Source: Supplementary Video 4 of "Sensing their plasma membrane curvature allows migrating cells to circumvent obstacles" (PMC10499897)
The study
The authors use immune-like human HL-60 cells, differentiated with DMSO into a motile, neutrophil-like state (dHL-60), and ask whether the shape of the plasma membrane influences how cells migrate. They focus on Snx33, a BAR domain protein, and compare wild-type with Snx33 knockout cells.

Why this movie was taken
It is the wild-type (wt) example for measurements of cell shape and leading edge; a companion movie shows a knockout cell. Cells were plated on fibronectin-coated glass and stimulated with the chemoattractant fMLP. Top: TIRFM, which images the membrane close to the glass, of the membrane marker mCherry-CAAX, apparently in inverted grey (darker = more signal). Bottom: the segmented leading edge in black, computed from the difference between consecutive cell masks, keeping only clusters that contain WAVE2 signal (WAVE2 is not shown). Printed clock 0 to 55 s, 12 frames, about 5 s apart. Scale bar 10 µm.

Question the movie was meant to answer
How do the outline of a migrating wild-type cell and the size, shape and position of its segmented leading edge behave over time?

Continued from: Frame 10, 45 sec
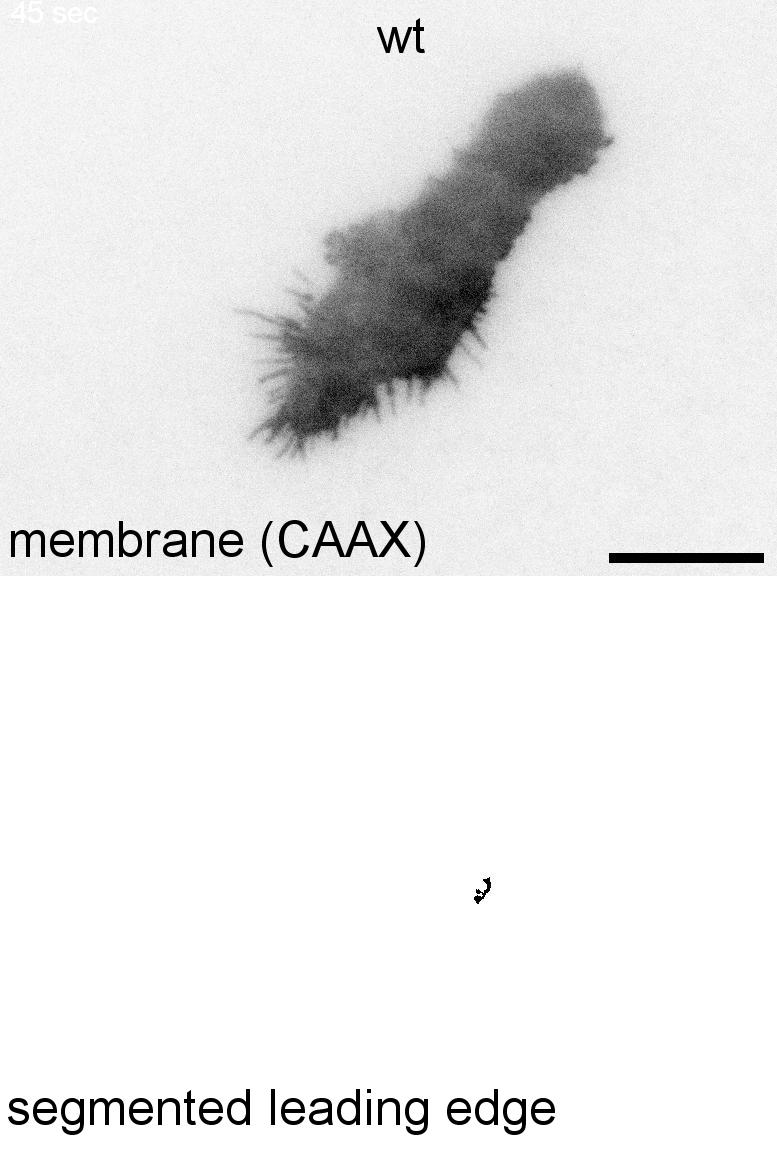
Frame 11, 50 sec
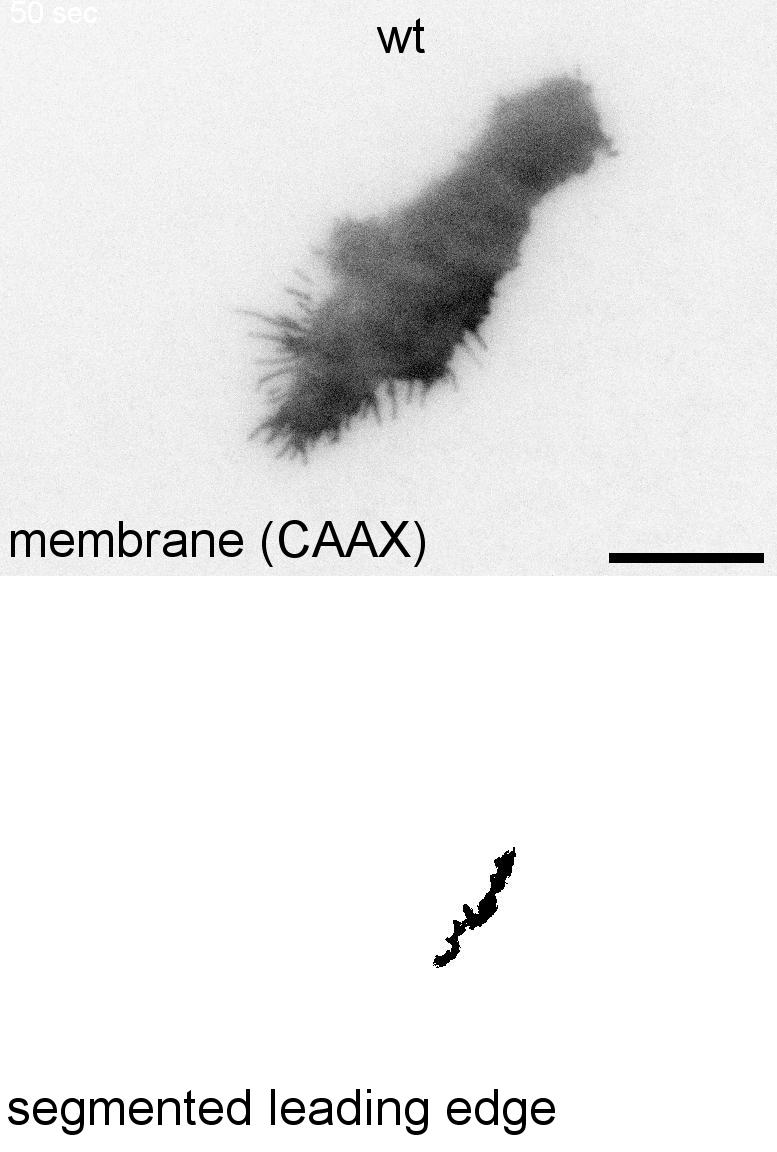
The cell keeps its old front in retreat while its smooth flank continues to give ground outward. The head shrinks by about half a micrometre and leaves short spikes at its tip and corner, probably retraction fibres now forming where the front used to advance, which favours true withdrawal over a mere pause. The flank just behind the neck bulges out by nearly 1 µm, mostly outside the small 45 sec mask, and the side lobe becomes more angular. The rear tip and its fibres hardly move, and the margin between the side lobe and the rear fibres draws in only locally, so rear contraction has little visible effect over this interval.

The current mask grows from a small patch into a nearly continuous band, about 9 µm long and 1 µm thick, from below the neck to the retraction fibres. This weakens the 45 sec view of a minor local gain: WAVE2-associated protrusion is probably building along the flank as the old front weakens. It could start a new lateral front, or be brief re-spreading of membrane onto the glass.

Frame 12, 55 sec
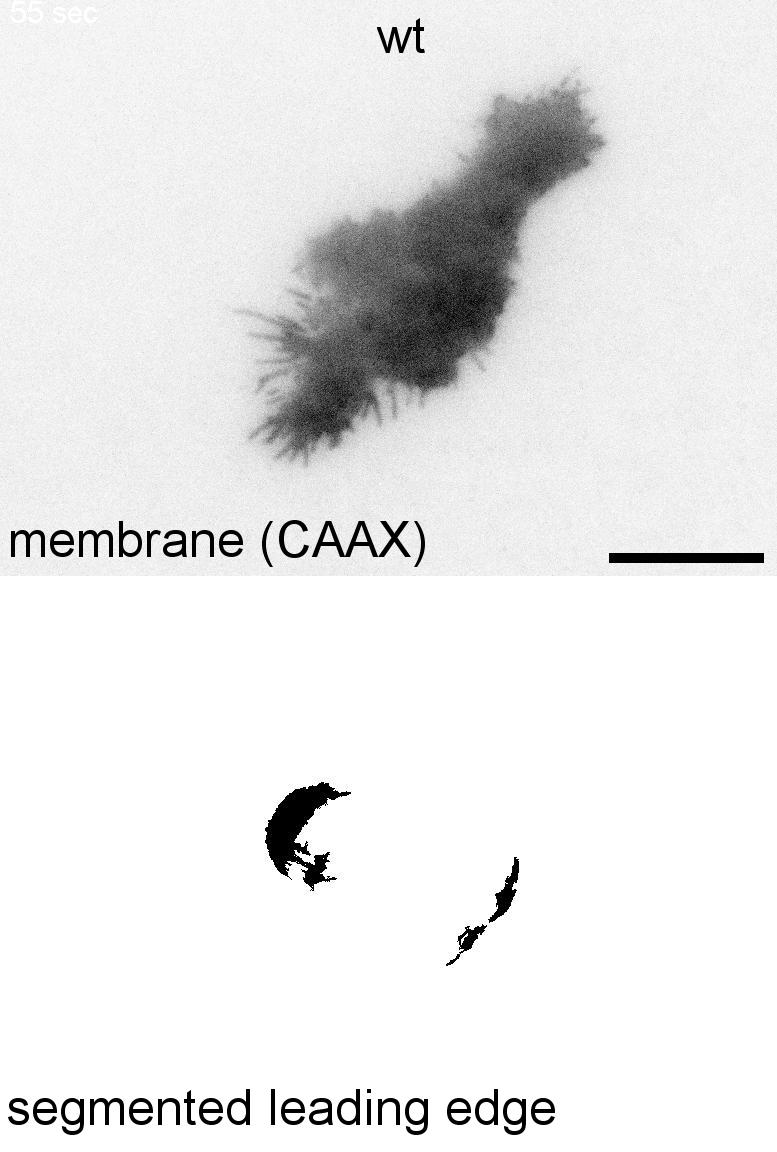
The cell keeps losing its old front and spreads from both flanks behind the neck. The head withdraws up to about 1 µm and bristles with short spikes, further support for true retraction. The smooth flank advances about 1 µm into the 50 sec band, covering the bases of its retraction fibres, so that mask marked real gain, though membrane re-spreading onto the glass may contribute. The opposite side lobe also broadens by up to about 1.4 µm into a smoother, fainter-CAAX sheet, probably a young lamellipodium. The 50 sec mask missed this gain, perhaps because WAVE2 there was still too weak to pass the filter. The rear tip stays put.

The mask now splits: a crescent up to about 2 µm thick caps the side lobe, while the smooth-flank band thins and breaks. The stronger candidate front is now the side lobe, although the gain this crescent marks lies beyond the last frame and cannot be checked. Competition between the two sites is plausible, but the movie ends before either wins. This wild-type leading edge is dynamic, collapsing and reforming elsewhere within about 20 s.

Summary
A neutrophil-like cell is known to crawl by building branched actin at a WAVE2-rich front while myosin contracts its sides and rear. From 0 to 35 sec this cell pushed one end forward in bursts. A patchy, lobed margin (0 to 10 sec) joined into a continuous front by 15 sec, flared on the smooth-flank shoulder at 25 sec and became a rounded lamellipodium at 30 sec. The tip gained about 1 to 3 µm per 5 s. The rear tip hardly moved, so the cell stretched from about 21 to just over 31 µm, with a neck behind its head. The rear margins drew inward between fixed-ended strands, probably retraction fibres anchored to fibronectin, consistent with contraction.

Protrusion then failed: the mask nearly vanished at 35 sec, the tip had begun to withdraw by 40 sec and bristled with spikes by 55 sec. Meanwhile the cell began spreading sideways from 45 sec, and at 55 sec the largest segmented edge lay on the side lobe.

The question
The movie answers this clearly for one cell, but only partly for wild-type cells in general. The outline changed from a compact, lobed shape (0 sec) to a long, necked one (25 to 45 sec), then widened behind the neck (55 sec). The segmented edge varied greatly in size: broken patches totalling about 24 µm² at 0 sec, a thin crescent of 6 µm² at 15 sec, a long arc of 23 µm² at 25 sec, under 1 µm² at 35 and 45 sec with a thin flank strip between them, and 20 µm² at 55 sec. Its position held at one end until 35 sec, then moved to the smooth flank from 40 sec and to both flanks at 55 sec. Most segmented area is covered by the cell one frame later, but the mask omits some real gains, such as the side lobe at 20 and 55 sec. It therefore measures WAVE2-associated advance, not all advance or all WAVE2. The companion knockout cell kept a segmented edge of about 9 to 22 µm² near the same end for 50 s. One cell of each kind cannot show what Snx33 does.

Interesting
First, the front failed when the cell was at its longest with its rear still attached. Stretching may have raised membrane tension, which in neutrophils is known to limit actin assembly through PLD2 and mTORC2 (PMC4900667). Local inhibition of Rac, which destabilises the fronts of HL-60 cells (PMC10553818), is an alternative. Confidence is low, because the movie shows coincidence only. Measuring tension with a membrane tether or Flipper-TR, imaging a Rac sensor, or lowering fibronectin density would help separate these.

Second, new edges appeared on opposite flanks after the old front weakened. In HL-60 cells, two optogenetically activated sides end with one high and one low in Rac (PMC10553818), so these sites may also compete. The relocation is clear, but competition here is a guess. Imaging WAVE2 and a Rac sensor for longer, or activating Rac optogenetically on one flank, would test it.

Third, the advancing smooth flank covered the bases of its retraction fibres by 55 sec. Fibres may keep membrane and adhesions ready for re-spreading, although lifted membrane settling onto the glass could look similar. Confidence is low to moderate. Imaging integrin and actin in combined TIRF and volumetric movies, or cutting fibres by laser, would separate these.

